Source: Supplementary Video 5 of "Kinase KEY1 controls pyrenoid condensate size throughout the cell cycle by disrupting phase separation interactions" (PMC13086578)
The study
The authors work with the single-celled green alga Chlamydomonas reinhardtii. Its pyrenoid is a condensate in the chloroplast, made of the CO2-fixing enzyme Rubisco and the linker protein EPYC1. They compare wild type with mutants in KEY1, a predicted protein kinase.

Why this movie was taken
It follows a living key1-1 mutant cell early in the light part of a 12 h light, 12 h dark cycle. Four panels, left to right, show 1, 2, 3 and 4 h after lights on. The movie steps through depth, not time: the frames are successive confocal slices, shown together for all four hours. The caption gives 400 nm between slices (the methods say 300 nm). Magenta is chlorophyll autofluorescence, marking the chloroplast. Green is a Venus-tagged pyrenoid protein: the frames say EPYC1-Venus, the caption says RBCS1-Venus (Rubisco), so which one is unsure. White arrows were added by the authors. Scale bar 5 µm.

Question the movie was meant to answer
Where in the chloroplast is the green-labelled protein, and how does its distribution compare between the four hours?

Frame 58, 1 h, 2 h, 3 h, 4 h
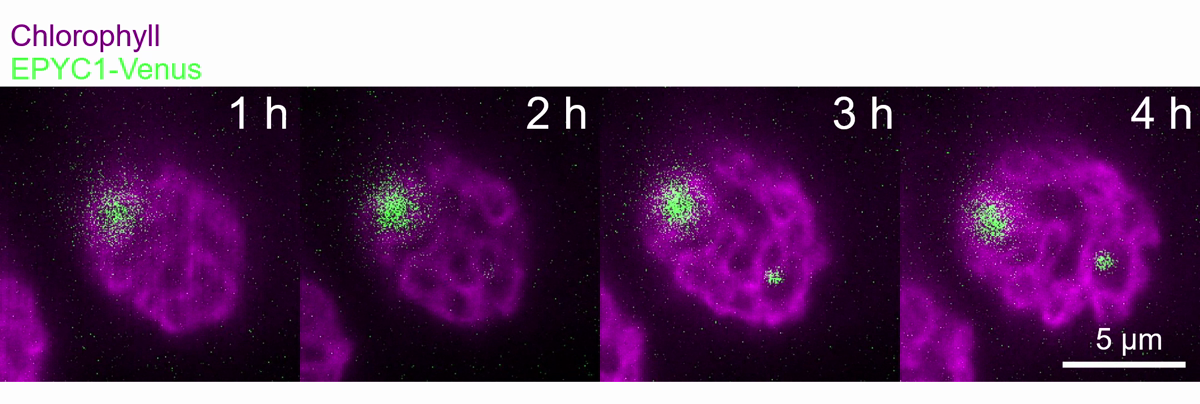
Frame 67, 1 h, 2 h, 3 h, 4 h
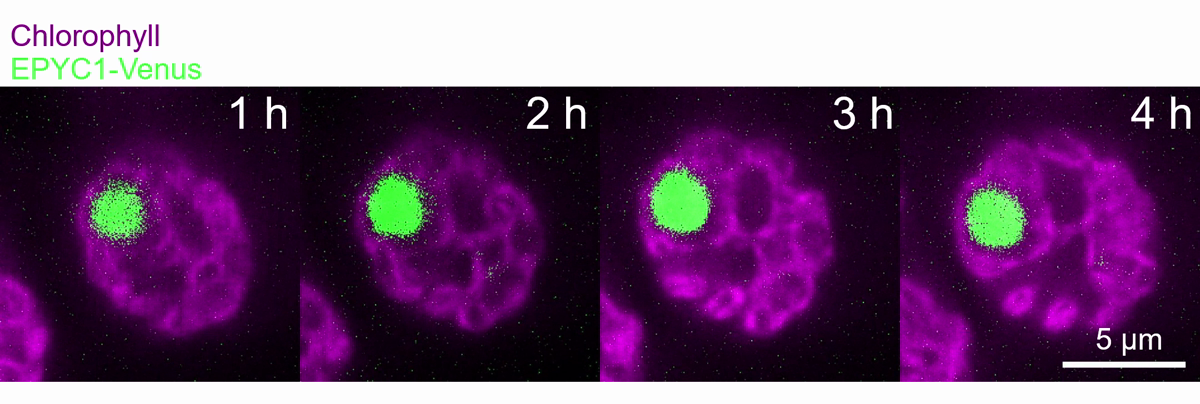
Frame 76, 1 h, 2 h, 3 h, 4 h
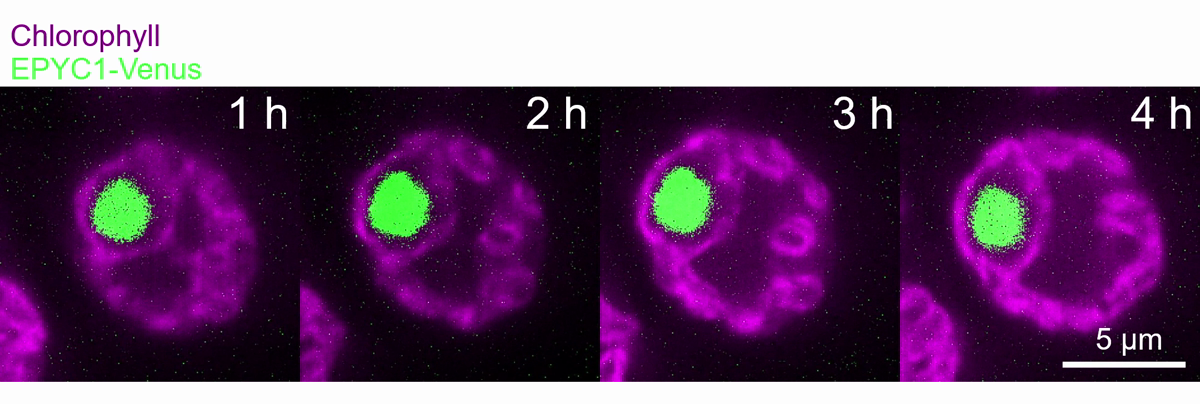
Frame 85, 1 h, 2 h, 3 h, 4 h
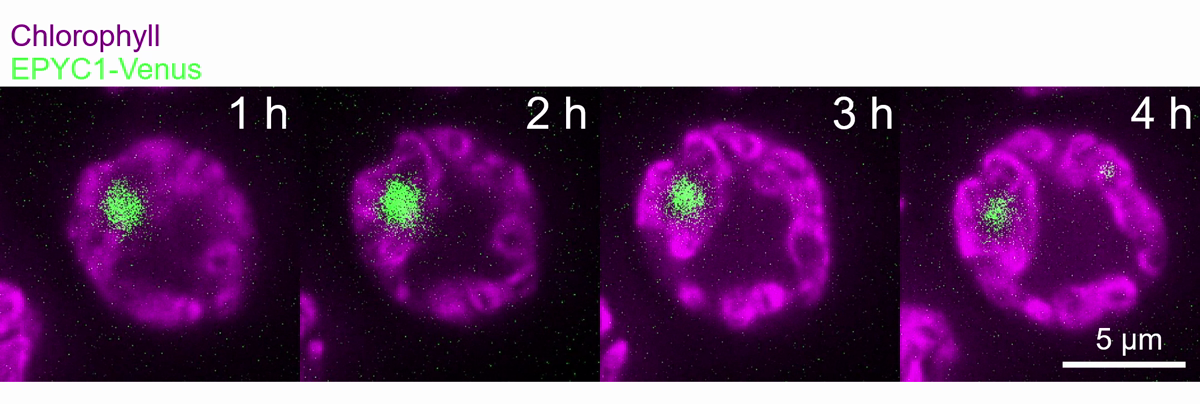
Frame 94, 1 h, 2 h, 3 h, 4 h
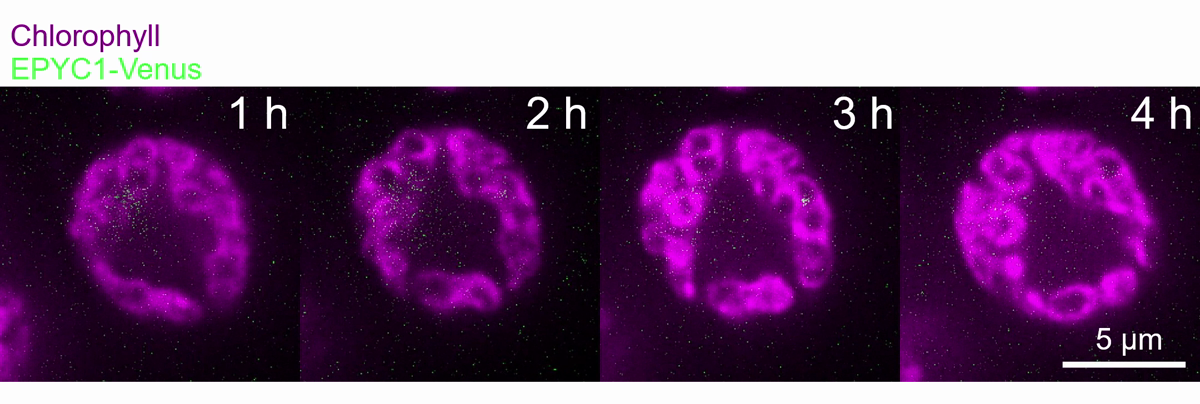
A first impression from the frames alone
The four matrix bodies are spaced almost as far apart as the chloroplast allows, roughly like a tetrahedron. Seen: no punctum forms beside the large condensate. One lies across the chloroplast at shallow depth, one in the wall across the hollow at mid depth, and one near the far face. Rough reading: from the scale bar and a slice step of 300 to 400 nm, every pair at 3 h and 4 h is about 4.5 to 6.5 µm apart. The cell is only about 8 µm wide. Inference: each body may deplete dilute Rubisco or EPYC1 around it, so a new body condenses only where the pool is least drained. Alternatively, fixed seed sites may happen to be spread out, or bodies closer to the main one may have been absorbed before 2 h. The depth axis is uncertain, and this is one cell. The 3 h and 4 h bodies are probably the same ones, so they are not independent evidence.

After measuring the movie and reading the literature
Four pyrenoid droplets in one cell lie well apart
In 1 of 2 kinase-lacking (key1-1) algal cells measured in 3D, the main Rubisco droplet and three new small ones sit about 4 to 6 micrometres apart, more evenly than most random placements but at about three-quarters of the largest possible gap; the other cell looks random, and the cause is untested.

The decisive test, 3D spacing in many synchronised key1-1 cells, cannot be run here, and the one independent test that could be run came out against the claim. The pattern is present in 1 of 2 key1-1 cells measured.

A Chlamydomonas chloroplast normally holds one Rubisco condensate, the pyrenoid. Without the kinase KEY1, extra condensates appear in the morning. The first reader proposed that in this cell the main condensate and three new puncta sit almost as far apart as the chloroplast permits, perhaps because each drains its surroundings.

The geometry is real. Three puncta stand clear of noise at 2, 3 and 4 h. With the Methods' 0.3 µm step, pair distances are 4.2-5.7 µm at 2 h, 4.5-5.8 at 3 h and 4.7-5.5 at 4 h; a 0.4 µm step stretches the longest to 7.4. The four points form a fairly regular tetrahedron at 0.3 µm, a less regular one at 0.4.

"As far as the chloroplast allows" is too strong. An optimised arrangement reaches a smallest gap of about 6 µm, so this cell achieves 70-76%. The puncta lie only at the 51st to 76th percentile of chloroplast distance from the main condensate, and the mean of all distances is ordinary. Distance from the main body alone, and spacing among puncta alone, are also ordinary. Only the absence of any close pair is unusual: about 1-4% of random placements do as well, or 1-5% if pairs nearer than 2 µm are disallowed. That test was suggested by the pattern itself, and the three hours are one configuration carried almost rigidly forward. Blur above and below the main condensate could hide a nearby punctum.

In Supplementary Video 1 the key1-1 cell has eight bodies, with pairs 1.7-2.2 µm apart, indistinguishable from random. It is unsynchronised, so an imperfect comparison. Extended Data Fig. 3e shows a new punctum about 2.1 µm, in projection, from the main body.

The best-supported account is scattered nucleation that happened to be well spread here, with persistence because ripening stalls without KEY1, as the authors model. Depletion is untested: the display clips the diffuse signal. The paper's repulsion mechanism needs kinase activity, so it should not act here.

In the passages and figures examined, the paper counts the ectopic condensates and simulates even spacing under KEY1 activity; I found no 3D spacing measurement in the mutant. Equal spacing of bacterial carboxysomes is known, by a different mechanism. This is a one-cell lead of low interest.

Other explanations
1. Depletion around existing droplets biases where new ones condense (about 17%). For: smallest gap beats about 95-99% of random placements; a passive sink needs no kinase (inference). Against: puncta do not seek the region farthest from the large body, distance from it is ordinary (P about 0.14), and Video 1 has close neighbours. The gradient test was uninformative: diffuse signal is clipped (about 0.3-1 grey level in chloroplast beyond 2.5 µm, no rise with distance), with no positive control.
2. Close bodies fused or were drained before 2 h (about 10%). For: hourly sampling could hide it. Against: conditioning on no pair within 2 µm still gives P 0.011-0.05; the paper's model has slow ripening without KEY1.
3. Fixed seed sites such as membranes or starch-associated places (about 7%). For: near-rigid persistence; punctum A lies in a gap in the chlorophyll mask at 3 and 4 h. Against: persistence does not show what chose the site; B lies inside the mask; no seed marker.
4. KEY1-driven repulsion, as simulated in Fig. 6f (about 1%). Against: the cell lacks KEY1, and the authors report EPYC1 unphosphorylated in the mutant.
5. Measurement artefact (about 2%): missed punctum in the axial blur, or wrong z step; the step changes numbers but not the conclusion.

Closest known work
Nearest: PMC13086578 (source, opened; preprint PMC12632510 opened). Same ectopic droplets; even spacing only in simulation with KEY1 activity. Left as new: a 3D distance measurement in one key1-1 cell, which has no KEY1.
PMC6328274 (opened): McdA/McdB spreads carboxysomes to maximal neighbour distance, lost in mutants. Same idea of spaced Rubisco bodies; differs in bacterium, protein gradient on the nucleoid, moving bodies.
PMC10104779 (opened): condensate sizes from nucleation and coalescence, droplets placed at random in simulation; size, not spacing, in the passages read.
PMC8241490 (opened): theory of chemical control of droplets; passages read concern size and ripening.
PMC13167743, PMC11649565 (not opened, listing only): pyrenoid mutants; no spacing mentioned in the openings.

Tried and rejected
First segmentation included out-of-focus chlorophyll and the script failed on an edge slice; replaced by a local-contrast mask checked by overlay. Alternative masks (holes filled, outer shell, top slices dropped), exclusion radii 1.4-2.5 µm and both z steps left the result similar. Diffuse Venus gradient: uninformative, clipped. Rise in evenness 2 to 4 h (ratio 0.73 to 0.86): not pursued; residuals up to 0.5 µm in a cell that turns up to 21 degrees. Cells in Extended Data Fig. 3d cannot be tested in 3D. First peak search was swamped by the white border and redone.

